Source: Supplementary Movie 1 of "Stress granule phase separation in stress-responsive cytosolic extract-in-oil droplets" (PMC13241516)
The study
The authors make cell-free cytosolic extracts from cultured human cells, enclose them in surfactant-stabilised water-in-oil droplets of varied, roughly cell-like size, and test how the extract responds to stress triggers. There are no intact cells in the droplets.

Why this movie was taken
To follow two stress-granule marker proteins in real time in droplets given a stress trigger. According to the methods and the labels, the extract is from human U2OS cells expressing mCherry-G3BP1 and YFP-TIA1. It was mixed with 250 nM double-stranded RNA, which can activate the kinase PKR, encapsulated at once, kept on ice, then moved to a preheated stage at 37 °C. Left panel: mCherry-G3BP1 (magenta). Right panel: YFP-TIA1 (green), same field. Spinning disc confocal, 20x dry objective, one image every 2 min; the printed clock (h:min) runs from 00:20 to 01:46. Scale bar 25 µm. The supplement's description names YFP-G3BP1, which does not match the labels. No untreated control is shown.

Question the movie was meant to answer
Does the distribution of G3BP1 and TIA1 inside the droplets change over time after double-stranded RNA is added and, if so, when and how?

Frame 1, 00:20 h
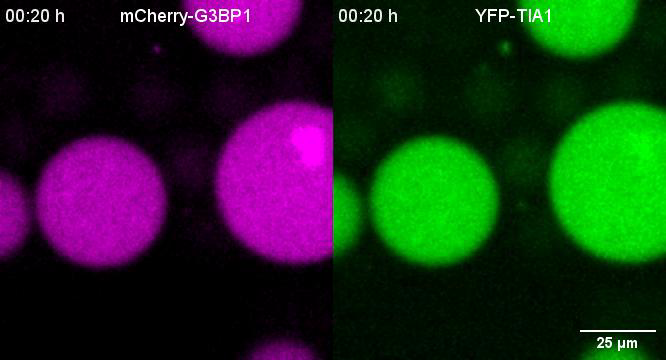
Each droplet is a sealed portion of U2OS cytosol, with no nucleus or plasma membrane, carrying soluble proteins, RNA and presumably ribosomes still able to translate. In intact cells, double-stranded RNA makes PKR dimerise and phosphorylate itself and then eIF2α. Initiation stalls, ribosomes run off, and the exposed mRNA gives G3BP1 a multivalent scaffold on which it condenses into stress granules that recruit TIA1. The experiment asks whether cytosol alone can take that last visible step; PKR activity and translation are not reported here.

At 00:20 the extract is still essentially mixed: mCherry-G3BP1 and YFP-TIA1 fill the in-focus droplets, the two largest about 44 and 54 µm across, almost evenly, without discrete granules. Either the upstream signalling has not yet exposed enough RNA, or any clusters are too small to resolve with this objective.

The exception is an irregular mass about 12 µm across in the largest droplet, strongly enriched in G3BP1 but only faintly in TIA1. Its size, ragged outline, presence in only one of the visible droplets and weak TIA1 content argue against a newly nucleated stress granule; it is more probably a protein aggregate or cell remnant carried over from extract preparation. The diffuse pool around it is therefore the better baseline for condensation.

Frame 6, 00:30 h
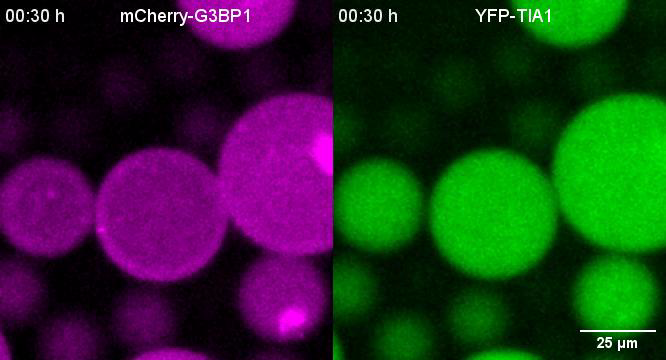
G3BP1 is beginning to redistribute while TIA1 stays dissolved. By 00:28–00:30, mCherry-G3BP1 forms a thin rim just inside the boundary of the central droplet, and more faintly in its neighbours, rising to about 1.2 times the interior as the interior dims. YFP-TIA1 has no matching rim, so this is not simply an optical edge effect. G3BP1 is probably adsorbing to the surfactant interface, or forming clusters too small to resolve that wet it. Uniform bleaching does not explain the dimming: the central droplet's interior loses nearly 30% of its G3BP1 signal and only about 12% of its TIA1 signal, while G3BP1 hardly changes in the small droplet below. Loss to the boundary probably contributes, but a thin rim is unlikely to hold all of it.

Small G3BP1 specks appear in individual frames, including one at the rim and one in the smaller left droplet at 00:30, but they lack clear TIA1 partners. Stress-granule-like assembly containing both proteins is therefore not yet evident, and the rim alone does not show that PKR has acted.

A second droplet, below the central one, carries a similar TIA1-poor mass from when it came into view at 00:22, still consistent with carried-over aggregates.

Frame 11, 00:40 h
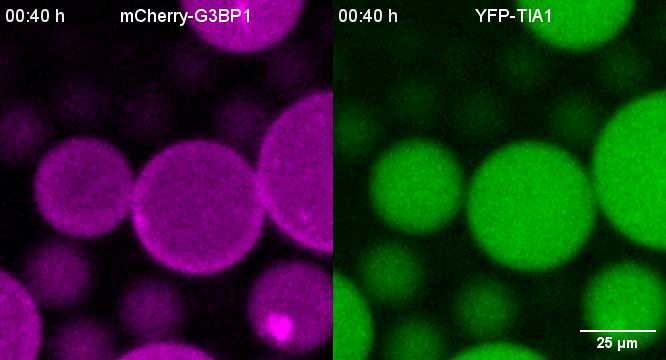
The extract remains in a lag phase for co-assembly: G3BP1 finishes enriching at the droplet boundary, while TIA1 remains dissolved throughout. In the central droplet the G3BP1 rim strengthens from about 1.2 to 1.3 times the interior by 00:36 and then levels off, and the interior stops dimming by 00:34; a rim is also visible in its two neighbours. Rapid filling to a plateau without TIA1 fits adsorption to limited sites at the surfactant interface better than progressive granule growth, though unresolved clusters wetting the boundary remain possible. TIA1 keeps fading slowly throughout the interval, so its loss of signal does not follow that of G3BP1.

Small G3BP1 specks continue to appear, at the central droplet's edge at 00:34, inside it at 00:38 and in the largest droplet at 00:40. Only the speck in the left droplet can still be found, more faintly, at 00:32, and none has a clear TIA1 partner. They could be early clusters or small aggregates diffusing through the optical section, so sustained assembly of both proteins is not yet shown. If PKR is already active, its effect has not reached visible co-condensation.

The G3BP1-rich mass in the lower droplet fades and returns repeatedly, probably by moving through focus rather than dissolving and re-forming. TIA1 exceeds the dissolved pool there by only about 10–15%.

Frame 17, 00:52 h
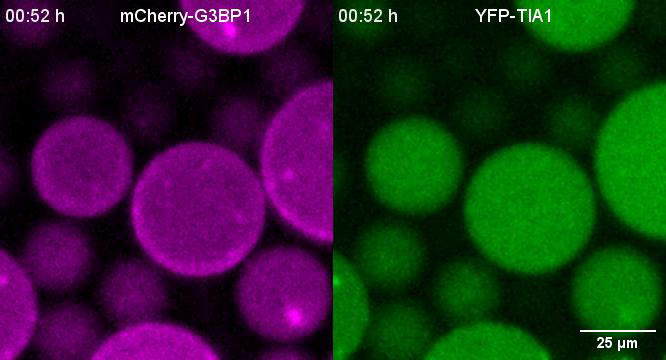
The extract shows its first hints of G3BP1–TIA1 co-assembly, while most TIA1 remains dissolved. In the droplet at the left edge, small G3BP1 foci appear at 00:50 and 00:52 with TIA1 partners, the pairing expected of stress-granule-like condensates. If PKR has acted, ribosome run-off may now be exposing enough mRNA to support such clusters, but neither step is measured.

G3BP1 clustering is running ahead of TIA1. Several specks and short strands appear in the central droplet at 00:44 and 00:48, specks dot its rim at 00:52, and a brighter G3BP1 focus in the top droplet at 00:50–00:52 has no visible TIA1. In the central droplet's 00:44 specks, G3BP1 stands about 20–35% above the pool and TIA1 only about 10%, although the bright TIA1 background still leaves room to show more. They are short-lived or leave focus between frames.

The lower droplet's mass begins to take on TIA1: faintly at 00:42, then clearly at 00:48–00:50. Where G3BP1 is equally bright, TIA1 rises from about 20% above the dissolved pool at 00:42 to 40–50% at 00:48–00:50. It is probably recruiting TIA1 as a pre-existing scaffold, although its motion through focus still blurs individual readings.

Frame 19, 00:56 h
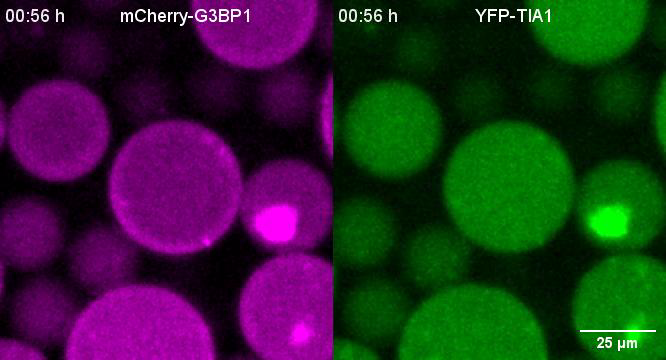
G3BP1–TIA1 co-assembly is spreading beyond the single droplet where it was first suggested. At 00:54 the central droplet holds two discrete G3BP1 foci near its edge, nearly 50% above the pool, with TIA1 partners only 13–19% above theirs. They are gone from the plane by 00:56, probably by diffusing out of focus. By 00:56 a droplet entering at the lower right carries a bright focus of both proteins and a smaller paired one. This fits RNA-scaffolded G3BP1 condensates that recruit TIA1, with TIA1 still lagging in some of them, though most of both proteins remains dissolved.

The lower droplet's mass is now intensely rich in both proteins and about 12 µm across. Its jump in size within one 2 min interval is more likely movement into focus than growth. Its composition is another matter: where G3BP1 is equally bright, TIA1 now stands about 75% above the dissolved pool, against 40–50% at 00:48–00:50. Movement through focus should dim both proteins together, so the change in their ratio favours recruitment of TIA1 onto an old G3BP1-rich scaffold. The dissolved TIA1 around it is not visibly depleted between 00:54 and 00:56.

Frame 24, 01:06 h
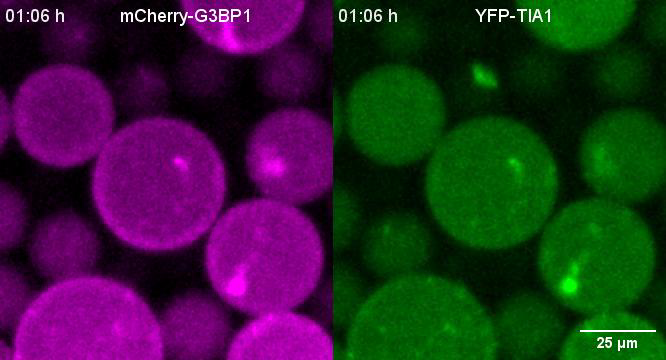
G3BP1–TIA1 co-assembly now lasts long enough to follow. In the central droplet, after a faint speck at 01:00, a loose cluster of both proteins appears at 01:02, is drawn out into a strand at 01:04 and is a compact focus with a short tail at 01:06. Three successive paired views make real assemblies more likely than passing specks, and TIA1 is now enriched almost as strongly as G3BP1, about 50% and 60% above their pools at 01:06. The strand suggests small condensates sticking together without rounding up, as a gel-like RNA–protein network might, although movement or an extract fibre could give the same shape.

By 01:06 the neighbouring droplet below has a bright paired focus trailing a TIA1-rich strand, and TIA1 specks dot other droplets. Assembly is therefore spreading, consistent with mRNA release downstream of PKR, while most of both proteins stays dissolved.

The large mass shrinks after 00:58, probably by leaving focus, and both proteins weaken in it. Even in this faint view TIA1 is still enriched at 01:06, about 50% above the pool, whereas similarly faint views at 00:40 and 00:52 showed only about 15% and 27%. The scaffold has therefore kept gaining TIA1 relative to G3BP1. G3BP1 patches in the top droplet at 01:00 remain nearly free of TIA1, so droplets, or patches within them, differ in when TIA1 joins.

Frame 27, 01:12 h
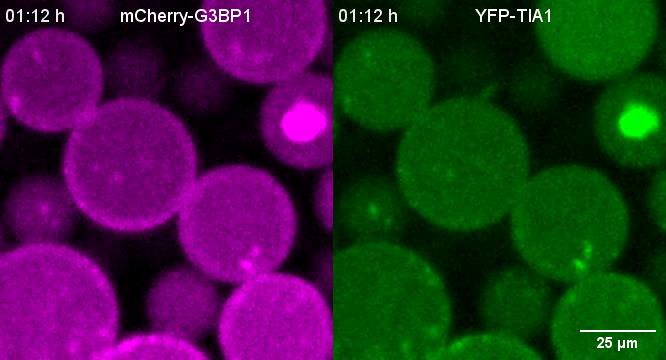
G3BP1–TIA1 assembly is now spread across more droplets, but individual assemblies stay small and keep rearranging. From 01:08 the small foci are, on average, as enriched in TIA1 as in G3BP1, so TIA1 joining has caught up with G3BP1 clustering across much of the field. In the droplet below the central one, the paired focus remains traceable: it is elongated beside the droplet edge at 01:10 and appears as two or three separate foci by 01:12, each with TIA1. That fits loosely linked RNA–protein clusters rather than a liquid drop that fuses and rounds up, although tumbling through the optical section could look the same. Paired foci also appear in the upper left droplet, and specks of both proteins dot the largest one.

The large mass intensifies in both proteins from 01:08 and is 12–13 µm across by 01:10–01:12, the same size as at 00:56, so it has returned to focus without net growth. Its TIA1 content has nevertheless risen to about twice the pool where G3BP1 is also about twofold enriched. The pool around it is no dimmer than in the central droplet, so its uptake has not visibly drained the surrounding cytosol. Its core is probably a carried-over scaffold, because it was present from the start, but its TIA1 coat arrived during the movie.

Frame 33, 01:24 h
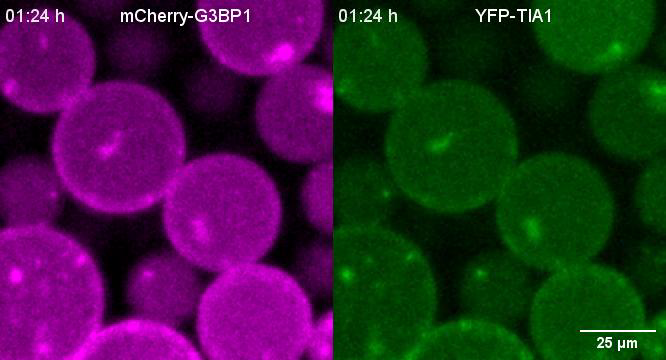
Larger G3BP1–TIA1 assemblies now occur in several droplets, fitting small condensates sticking together into loose RNA–protein networks. In the droplet below the central one, paired material at the edge at 01:18 becomes a compact body about 6–7 µm across by 01:20, then moves inward and looks dimmer and elongated by 01:24. Such rapid change probably combines coalescence with tumbling through focus, so its brightness does not measure growth. The largest droplet also holds a bright paired body low in its visible part, about 6 µm across, from 01:16 to 01:22. The central droplet shows an elongated paired assembly at 01:18, only small specks at 01:20–01:22, and a bent strand at 01:24. This irregularity favours gel-like linkage over liquid fusion, though these may not be the same object.

In the top droplet, G3BP1 patches give way to a compact focus by 01:20, with a TIA1 partner already visible and about half as enriched as G3BP1 by 01:22–01:24. G3BP1 can therefore cluster first and gain TIA1 later, here well after other droplets.

TIA1 is also joining the boundary. Its rim, absent at the start, is brighter than the interior in the central, left and lower droplets by 01:22–01:24, so both proteins now line the interface, probably as clusters that wet it. Both also remain substantially diffuse, and without an untreated control in this movie, dependence on double-stranded RNA or PKR is unproven.

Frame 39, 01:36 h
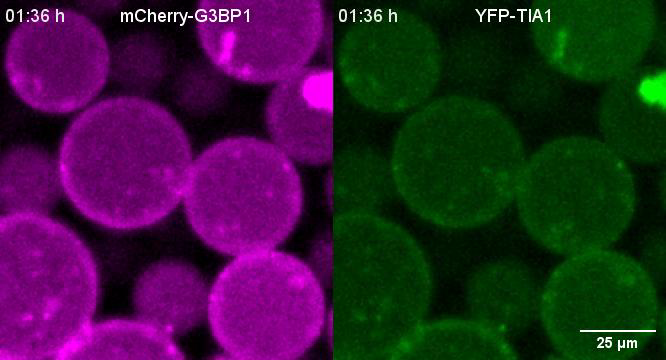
G3BP1–TIA1 assembly continues, but the assemblies keep loosening and regrouping rather than maturing into round granules. In the top droplet, the compact focus gives way to a row of paired foci by 01:26–01:28. From 01:30 a strand of both proteins persists there, 10–12 µm long by 01:32–01:36, and its TIA1 enrichment reaches about three quarters or more of that of G3BP1, so this late droplet is catching up. In the droplet below the central one, paired material gathers into a compact body at the edge at 01:30, then breaks into pieces by 01:32 and leaves only faint specks by 01:36. The central droplet's new strand at 01:34 is likewise a loose cluster by 01:36. This fits weakly linked RNA–protein clusters, although tumbling out of focus could mimic dispersal, so coalescence is only tentative.

The right-edge droplet's mass brightens steadily in both proteins from 01:28, regaining a visible size of about 11 µm by 01:34–01:36. It had already measured 12–13 µm, and the balance of its two proteins shows no sustained trend, so this is slow movement back into focus rather than further recruitment. The fading TIA1 pool around it matches the fading in other droplets and is not a sign of local uptake. At the boundaries, TIA1 continues to accumulate relative to the dissolved pool.

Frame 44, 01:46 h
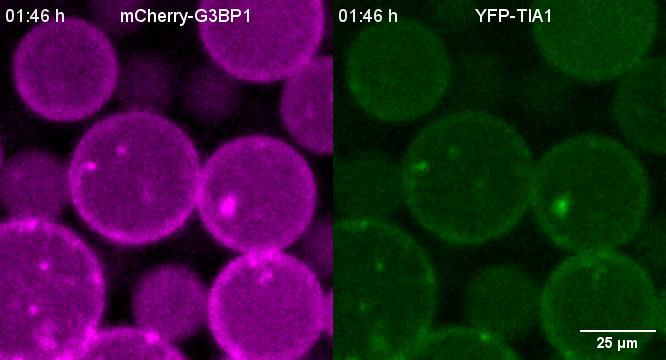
By 01:46 the extract has clearly moved from mixed cytosol to G3BP1–TIA1 assembly, but much of both proteins is still dissolved. In the droplet touching the central one, paired material appears at the edge at 01:40, becomes a compact body about 7–8 µm across by 01:42–01:44, then moves inward by 01:46. Small condensates probably gather near the interface and stick together, though so fast a rise partly reflects entry into focus. The central droplet, nearly clear at 01:38, again holds paired foci. The top droplet's strand reduces to foci by 01:42 and is gone from the plane by 01:44, and a bright paired mass 10–12 µm across in the largest droplet comes into view only at 01:44 in this interval, so neither loss need mean dissolution. The right-edge mass disappears as its droplet shifts outward.

Both proteins now line the boundary, G3BP1 about 1.5 times and TIA1 about 1.4 times as bright as the central droplet's interior. TIA1 has come to nearly match a rim that G3BP1 occupied first, so adsorption of G3BP1 alone is no longer enough; clusters of both proteins may wet the interface, or TIA1 may bind the G3BP1 and RNA already there. Cytosol alone can support assembly, but its dependence on double-stranded RNA and PKR remains untested in this movie.

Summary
Each droplet holds U2OS cytosol without a nucleus or plasma membrane. In intact cells, double-stranded RNA activates PKR, which phosphorylates eIF2α. Ribosomes then run off, and the exposed mRNA scaffolds G3BP1 into granules that recruit TIA1. The movie shows only the two proteins, not the signalling or translation.

At 00:20 both proteins were mostly diffuse, apart from a G3BP1-rich mass that was probably carried over from the extract; a second came into view at 00:22. G3BP1 lined the droplet boundary from 00:28 and reached a plateau by 00:36, while TIA1 stayed even. The first paired specks appeared at about 00:50–00:52. From 01:02 to 01:06 paired assemblies lasted through successive frames, and by 01:24 several droplets contained them. They remained irregular, changing between foci, strands and compact bodies, usually up to 7–8 µm and once 10–12 µm across, probably by sticking, loosening and drifting through focus. TIA1 lined the boundary too from roughly 01:08–01:24. At 01:46 paired foci coexisted with substantial dissolved protein. The lag fits slow release of mRNA, but warming or ageing of the extract could also produce it.

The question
The movie answers when and in what order. Both proteins are nearly uniform at 00:20; G3BP1 is rimmed while TIA1 is even at 00:40; paired assemblies are present at 01:06, more widespread at 01:24 and still present at 01:46. Onset is tentative at 00:50–00:52 and firm by 01:02–01:06.

G3BP1 goes first and TIA1 follows. Early G3BP1 specks carried at most about a third of the relative TIA1 enrichment; from 01:08 the two were, on average, equally enriched. The pre-existing mass in one droplet did the same without net growth: at equal G3BP1 brightness its TIA1 rose from about 1.1 times the pool before 00:40 to about twofold after 01:08. Weak TIA1 contrast or focus alone does not explain a changing ratio, although slower bleaching inside assemblies could add to it.

The cause is less certain. This movie has no untreated control. In the companion Movie 2, a mock droplet is almost uniformly diffuse with a few specks, whereas a droplet given double-stranded RNA holds a branched G3BP1 network; that supports dependence on the RNA, from one droplet each with no treatment times shown. Neither movie tests PKR. Double-stranded RNA can also activate RNase L, whose G3BP1-containing bodies form independently of phosphorylated eIF2α and are poor in TIA1 (PMC7008361). The late TIA1-rich foci therefore look more like stress granules, while the early TIA1-poor ones could be either.

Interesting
1. G3BP1 lines the boundary early and TIA1 joins about 40 min later, reaching 1.4 times the interior against 1.5 for G3BP1 in the central droplet. The mock droplet in Movie 2 has no such G3BP1 rim, so surfactant adsorption alone may not explain it, although those images were taken differently. The interface may seed clusters, with moderate confidence. Image mock droplets over the same time course, change the surfactant, and compare wild-type G3BP1 with condensation-defective mutants.

2. Assemblies form strands and loose clusters rather than rounding up. In Movie 2 only about a third of bleached G3BP1 in the RNA-treated network returned by 20 s, in the same branched shape, while mock droplets recovered almost fully within about 10 s. Together these suggest a gel-like network with partly exchanging G3BP1. Use fast three-dimensional imaging, recovery in both proteins, and RNase.

3. Dissolved TIA1 signal falls by about 85%, by similar factors in droplets with and without large visible assemblies. G3BP1 falls mostly before 00:34, then only slowly. Bleaching, or YFP's sensitivity to its surroundings, is more likely than recruitment as the main cause; uptake into unresolved clusters is possible, with low confidence. Image free YFP in the same extract, swap the tags, and pellet condensates to measure soluble TIA1.

